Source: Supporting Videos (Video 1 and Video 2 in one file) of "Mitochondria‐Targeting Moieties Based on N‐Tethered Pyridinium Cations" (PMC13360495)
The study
The authors compare positively charged chemical groups used to carry an attached cargo into mitochondria. Here the cargo is a psoralen-based inhibitor of the potassium channel Kv1.3, joined to triphenylphosphonium (compound 6a) or to 3,5-diphenylpyridinium (compound 6b).

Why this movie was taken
To test both compounds on 3D cultures of neoplastic and normal tissue. Bright-field time-lapse, no fluorescent marker. Video 1 shows murine pancreatic intraepithelial neoplasia organoids (label mP2); Video 2 shows murine normal pancreatic duct organoids (label mN11). In each, three independent cultures are stacked vertically: (A) untreated, (B) 6a at 5 µM, (C) 6b at 5 µM. The on-screen key says light objects are viable organoids and dark objects are dead ones. One image every 2 h for 72 h, with a clock in each panel; the file's first frame is Video 1 at 0 h and its last is Video 2 at 72 h. Explanatory text and chemical structures fill the right side. Scale not stated.

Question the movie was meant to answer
How do the growth, shape and viability of neoplastic and normal organoids change over time without treatment, with 6a and with 6b?

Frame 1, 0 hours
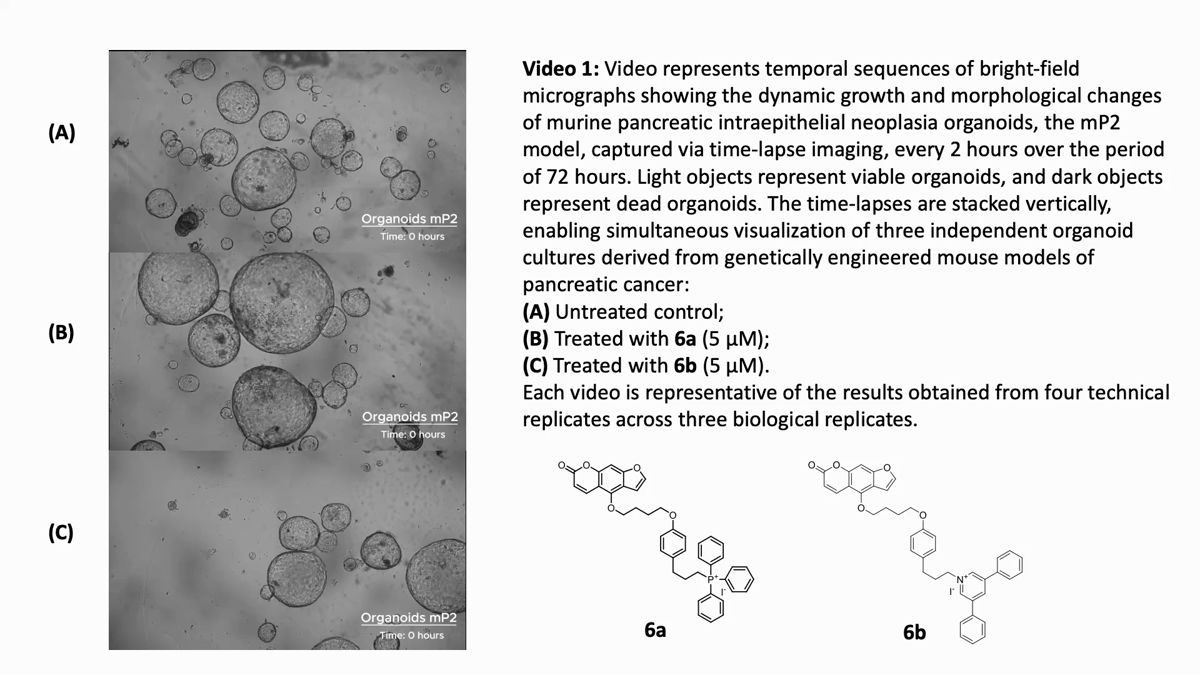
These mP2 organoids are hollow cysts of neoplastic pancreatic duct cells. In duct organoids generally, a polarised epithelium held together by tight junctions encloses a lumen, and ion transport into it draws water after it. Cysts therefore enlarge by both cell division and fluid pressure, and staying round requires living cells that can fuel their pumps and keep the wall sealed.

The experiment probes that dependence through mitochondria. The cations of 6a and 6b should be drawn inward by the negative mitochondrial membrane potential, bringing the psoralen to Kv1.3 in the inner membrane. In other cancer cells, blocking this channel disturbs the membrane potential, raises reactive oxygen species and triggers apoptosis.

At 0 hours the epithelium looks intact in all three cultures: most organoids are translucent and round with a thin, sharp rim, as expected of inflated cysts. Dark patches within some are probably shed cells or debris in the lumen, or thicker wall. A few compact, dark bodies, including one in the untreated culture, show that some death precedes any drug effect. The 6a culture starts with several very large cysts, while the untreated one has many smaller ones and the 6b field fewer, so each culture is best judged against its own start.

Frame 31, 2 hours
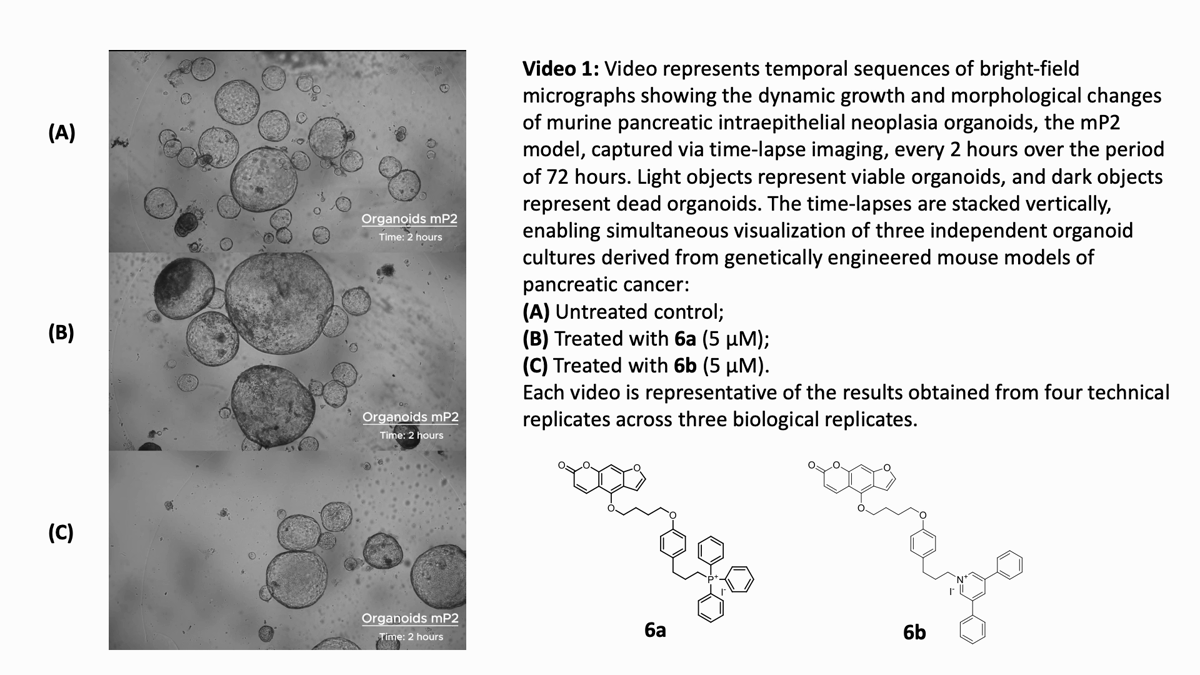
One large cyst in the 6a culture has lost fluid. Its diameter falls by about a quarter, which for a sphere means more than half its volume, far too much in 2 hours to come from cell loss alone. Its wall probably tore or its junctions leaked, letting pressurised fluid escape. The dark cap on one side is probably epithelium bunched as the wall recoiled, or gathered luminal debris, so it need not mean death. The sharp, round rim suggests the breach was small or has resealed. A second 6a cyst, cut by the lower edge of the field, shrinks and is already dense throughout. The two remaining large 6a cysts stay inflated but show more dark, grainy patches, possibly early cell damage or shedding.

In the 6b culture, the large cyst at the field's edge narrows by about a seventh, roughly a third of its volume, and the mottled cyst beside it flattens and becomes less regular. Untreated cysts instead widen by about 4 to 6%, so their secretion still outpaces leakage. Lost mitochondrial energy could weaken pumping and sealing, but large duct cysts also deflate spontaneously, so this is not yet clearly a drug effect.

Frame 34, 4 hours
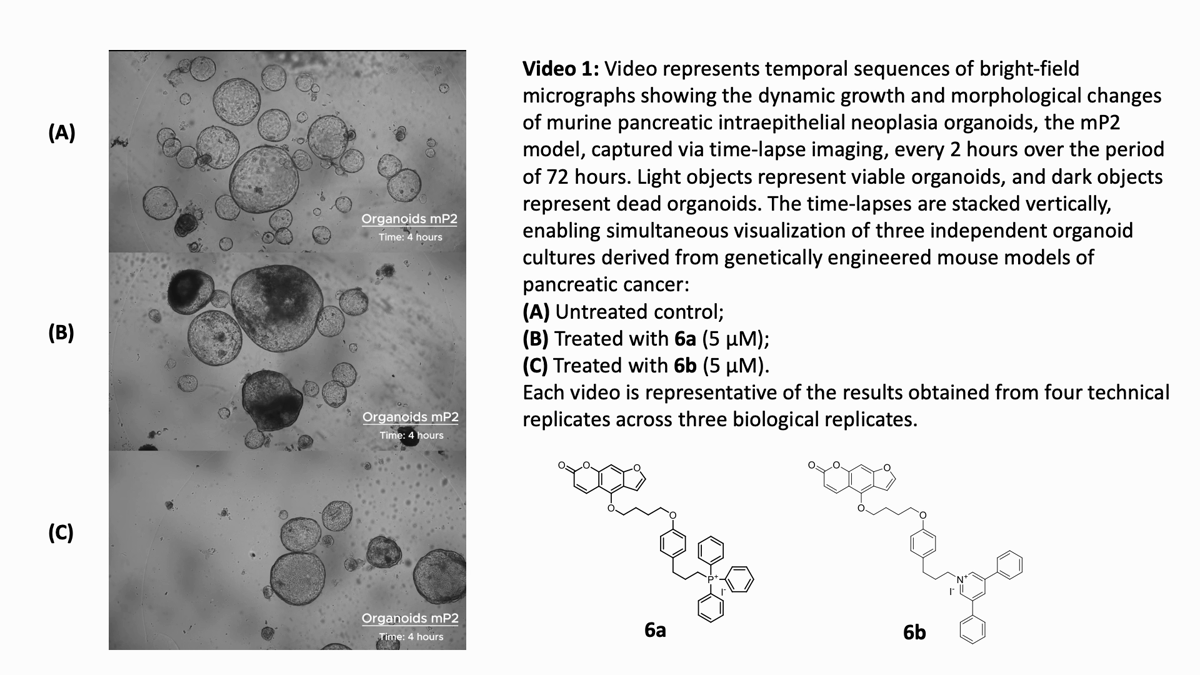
The largest cysts in the 6a culture are now failing together as pressurised epithelia. The lower one loses about a quarter of its diameter, buckles and develops a dense, dark band, while the biggest shrinks by about a sixth and darkens across its top. Losing this much fluid so fast points to leaking or torn walls. The darkening probably combines slack epithelium folding and thickening with cells or debris concentrating in the smaller lumen, so it does not by itself prove death.

The cyst that deflated first has shrunk again and its rim is ragged beside the dark cap, so my suggestion that it had resealed looks wrong. Its smaller 6a neighbours remain round and translucent, perhaps because larger cysts have more stretched walls.

Under 6b, the large cysts shrink more gently, by roughly a tenth, the edge one with a crinkled rim, as if slowly leaking or secreting less. Untreated cysts, including one similar in size to some shrinking treated ones, keep widening by about 4 to 6% per 2 hours, strengthening the case for a drug effect.

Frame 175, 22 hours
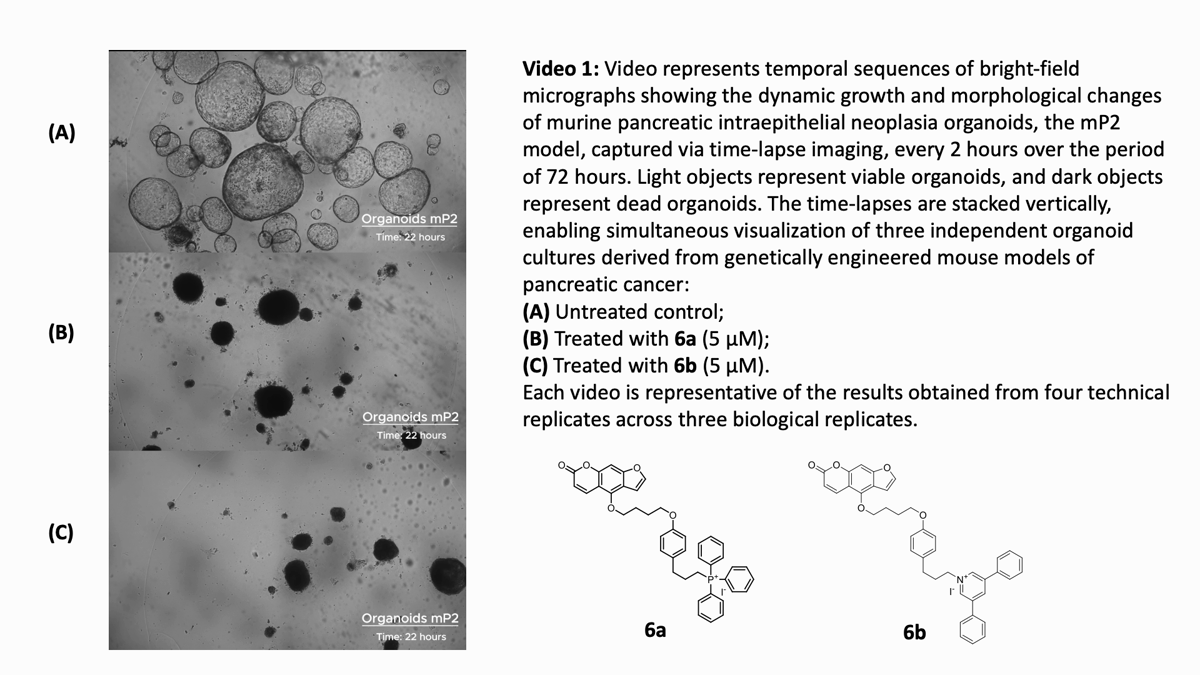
Under 6a, the neoplastic epithelium collapses completely. By 10 hours small cysts as well as large ones have become dense bodies, then barely change through 22 hours. The biggest falls to less than half its diameter, losing more than nine-tenths of its volume, so its lumen has essentially emptied and the wall has packed into a clump. With no re-inflation and ragged, debris-fringed edges, this fits the key's reading of death. The small cysts' escape at 4 hours was only a delay, so wall stretch affects timing at most.

Under 6b the same failure runs slower: the largest central cyst is still partly translucent at 12 hours and dark by 16, and the edge cyst darkens last. Slower uptake or weaker mitochondrial disruption could explain the lag, but bright-field shows neither mechanism nor type of death.

Untreated cysts keep secreting and probably proliferating: most of the larger ones widen 1.6- to 1.7-fold, about a fourfold gain in volume, while the big central one gains only a fifth and levels off at about 16 hours. Spontaneous deflation occurs here too, one cyst at a time. A small cyst loses a sixth of its width between 16 and 18 hours but stays round and has regained it by 22, so its wall resealed; a cyst left of the central one shrinks and darkens between 20 and 22.

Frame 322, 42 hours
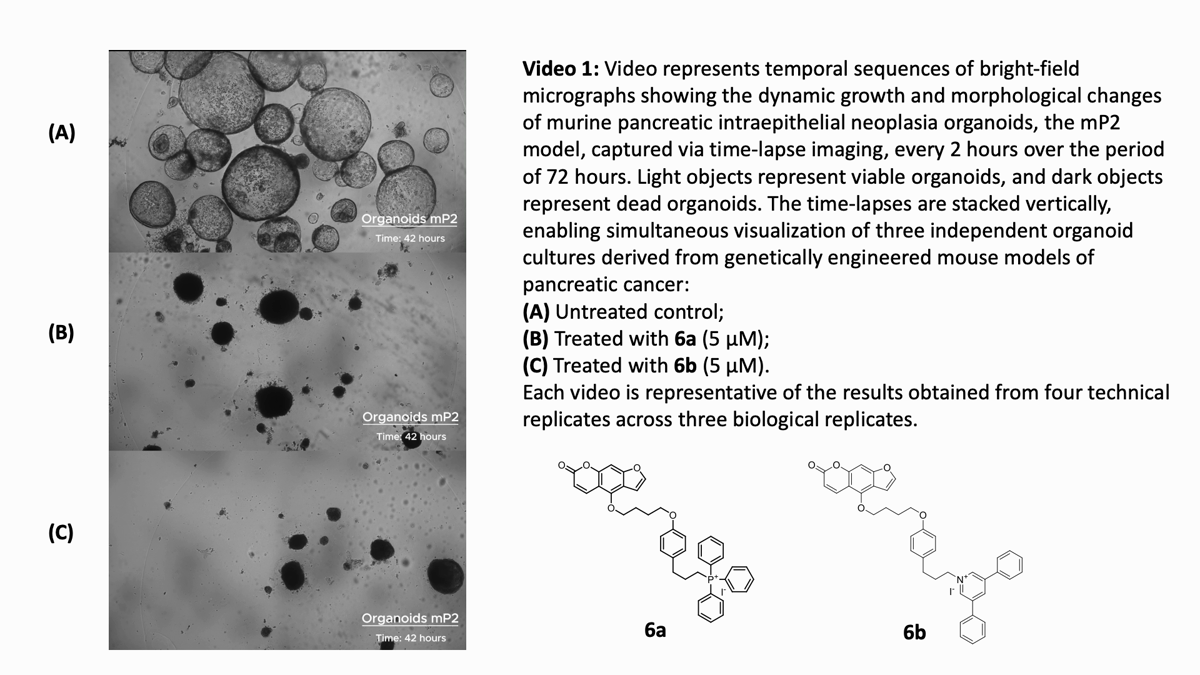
In the untreated neoplastic culture, growth no longer wins everywhere. The upper large cyst and one at the right widen by roughly a quarter, so their walls still seal and secretion still outpaces leakage. The big central cyst, flat since about 16 hours, does not widen, and its rim becomes darker and thicker, probably from cells crowding in a wall that is no longer stretching.

Several neighbours lose fluid at different times. The left-hand cyst loses about a fifth of its width between 30 and 34 hours but stays round, and two others drop by a similar step between 36 and 40. The small cyst that had recovered earlier shrinks from 30 hours and is crumpled by 34, which suggests a breach, then rounds up again by 42. The darkened cyst left of the central one refills from 22 to 36 hours, widening by about a third, before losing volume again by 38. Such saw-tooth swelling and collapse is known in pancreas organoids and is modelled as pressure build-up, rupture and resealing [PMC7903752]. It contrasts with the culture-wide, one-way collapse under treatment.

Under 6a the dense bodies hardly change, and under 6b the edge body compacts only slightly. With no re-inflation or regrowth over 20 hours, neither culture shows recovery.

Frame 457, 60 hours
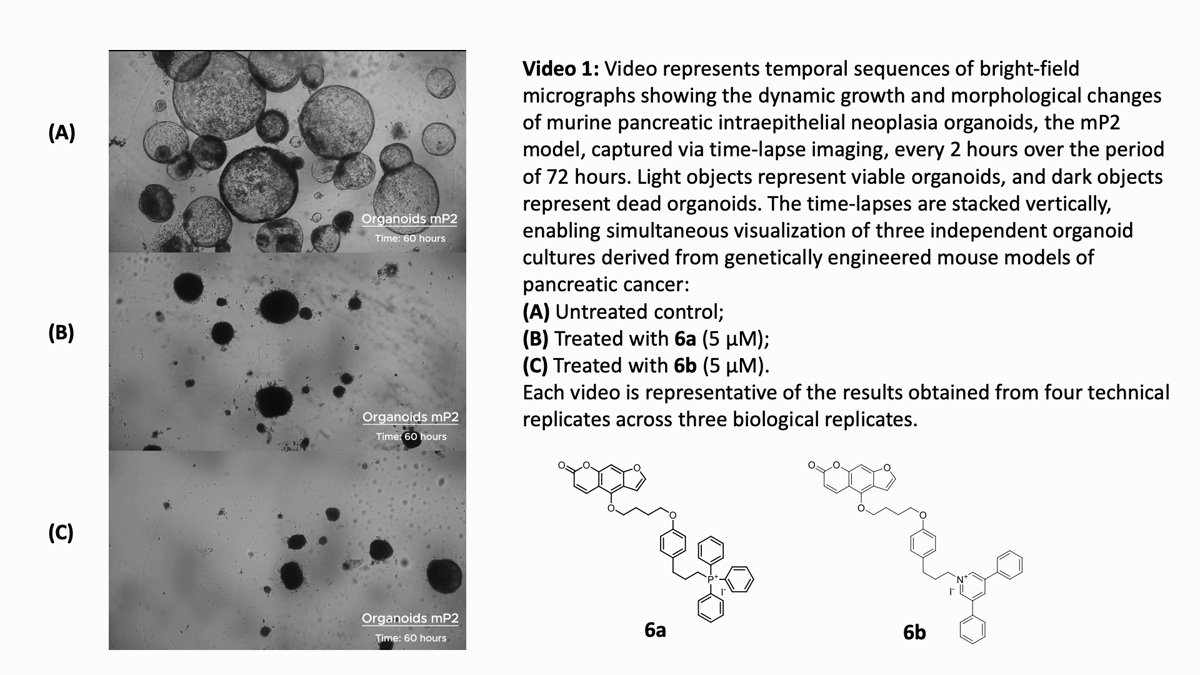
The untreated neoplastic epithelium splits further between cysts that hold pressure and cysts that fail. Small, well-separated cysts near the right edge widen by roughly a fifth to a third, about doubling in volume; the upper one loses a tenth of its width between 46 and 50 hours and then regrows, so it leaked and resealed. The large upper cysts still edge outward, so many walls remain sealed and secreting. The central cyst holds its size while its rim darkens further, which fits cells packing into a wall that no longer stretches, though bright-field cannot distinguish that from stressed or dying cells.

The left-hand cyst, still round at 44 hours, shrinks and loses its shape by 50, then becomes dense and crumpled by 54. This decline over about 10 hours suggests a slow leak or failing secretion more than a sudden tear. The small cyst that had crumpled and rounded up swells a little further until 46 hours, then shrinks into a dark body by 52 that resembles the treated ones, probably dead; recovery can therefore be followed by final failure. Local crowding may contribute.

Under 6a and 6b nothing re-inflates or regrows, so the losses look irreversible on this timescale.

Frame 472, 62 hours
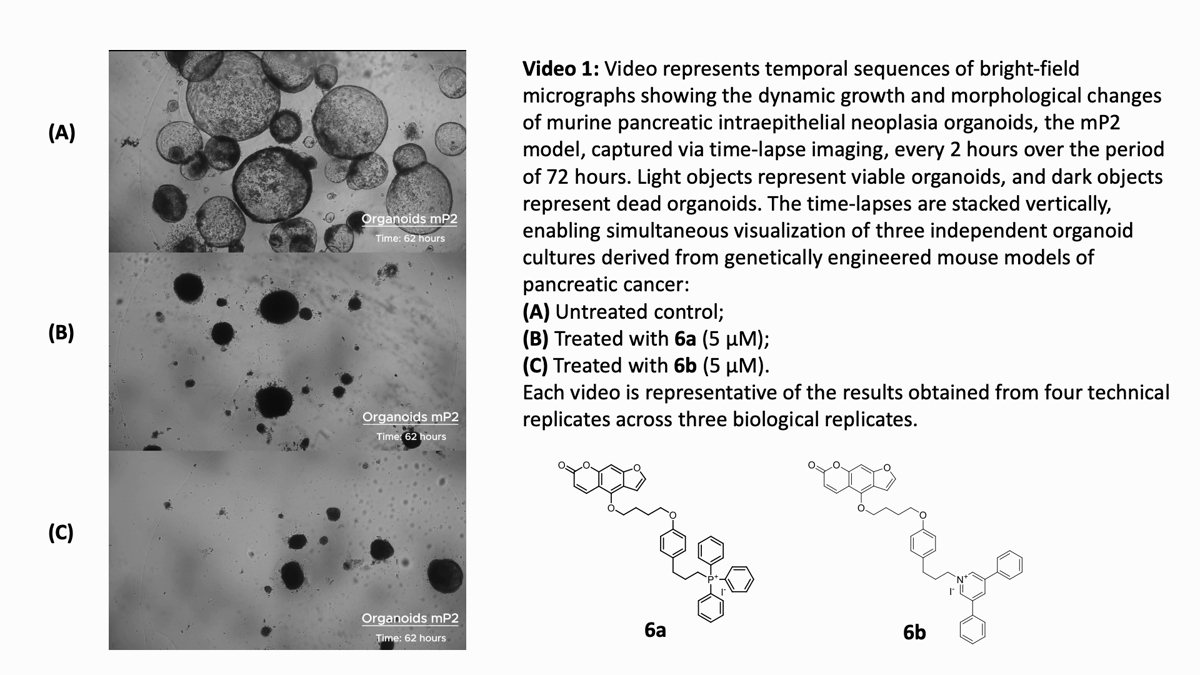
The untreated neoplastic cysts hold a steady state over these 2 hours: the large ones keep their diameter and round outline, so their walls stay sealed and secretion roughly balances leakage. The whole untreated field shifts sideways as one, which is stage or gel movement, not organoid migration. Growth at the recent pace, roughly a quarter to a third in width over 18 hours, would add only a few percent here, so the lack of visible widening does not show that it has stopped.

The central cyst keeps its full size despite its thick, dark rim. That argues against a large leak and shows that a dark rim alone does not mean a collapsed epithelium, although some of its cells may be stressed or dying. The crumpled left-hand cyst does not refill, so its wall has not regained the seal or the secretion needed.

The 6a and 6b bodies stay dense and unchanged, with no sign of recovery.

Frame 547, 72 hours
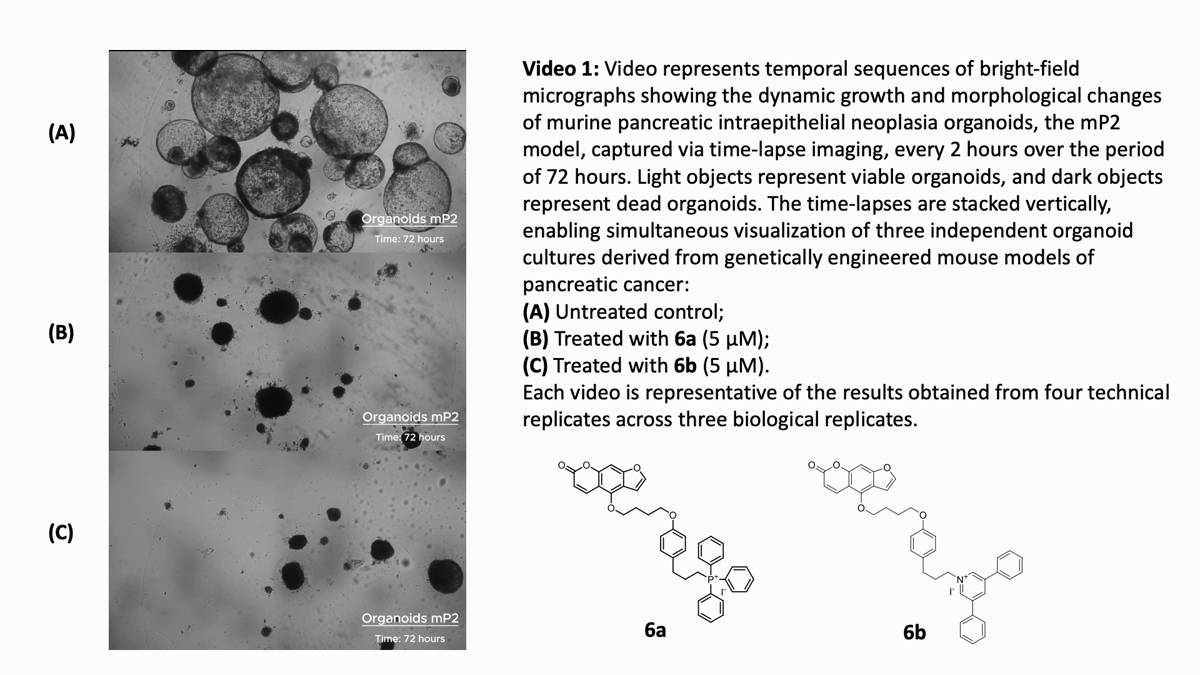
Three untreated neoplastic cysts lose fluid as the Video 1 series ends. The upper of the small, well-separated cysts at the right edge shrinks stepwise from 62 hours to about two-thirds of its width by 72, while a dark mass gathers on one side. The stepwise loss suggests a continuing leak, in a cyst that had already dipped and recovered near 50 hours. Since it had space around it, crowding is not required for failure; over-stretch or a local cell defect could suffice.

The central cyst builds up a dark cap on one side, then shrinks by just under a tenth in diameter between 70 and 72 hours, losing about a quarter of its volume. The earlier sign that its wall still sealed held only until about 70 hours; its dark rim may have been an early mark of a weakening epithelium. The upper large cyst also narrows slightly from 64 hours, by about a twentieth, so even the biggest pale wall may be starting to leak.

The other large pale cysts stay round and hold their size, so sealing and secretion persist there to 72 hours. The 6a and 6b bodies remain dense, showing no recovery.

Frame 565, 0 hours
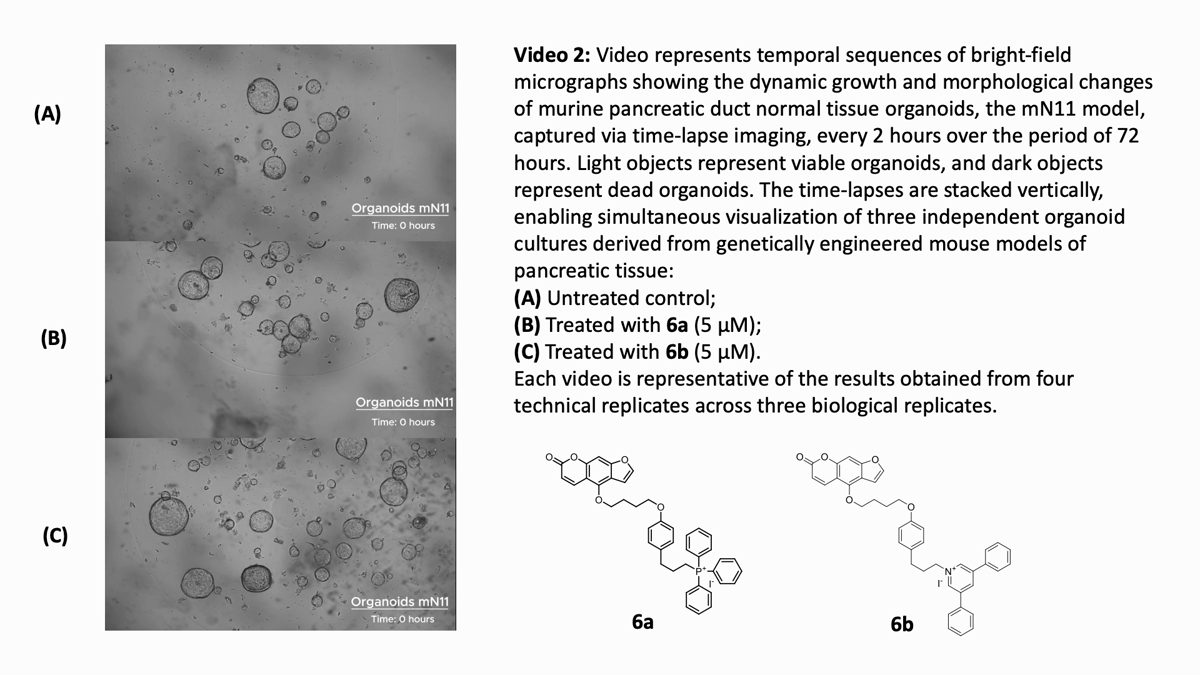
The clock restarts here on separate cultures of normal duct cells, so nothing has re-inflated. These mN11 organoids are also hollow, fluid-filled cysts: most are round and translucent with a thin, distinct rim, so their epithelium seals and holds fluid without neoplastic change.

They now test selectivity. In other work, related phosphonium-linked psoralens killed cancer cells but spared a non-tumoral pancreatic duct line that also carries Kv1.3, which was put down to the malignant cells' higher oxidative stress [PMC5925966]. If 6a and 6b instead damage duct cells generally, these cysts should collapse too.

The starting points differ. The untreated culture has few, mostly small cysts. The 6a culture includes a touching cluster, one member with a rough rim, and a large cyst with a dark internal streak, probably a wall fold or luminal debris. The 6b culture is more crowded, with many fragments and one darker, still round cyst, perhaps thicker-walled or already stressed; that darkness should not be credited to 6b.

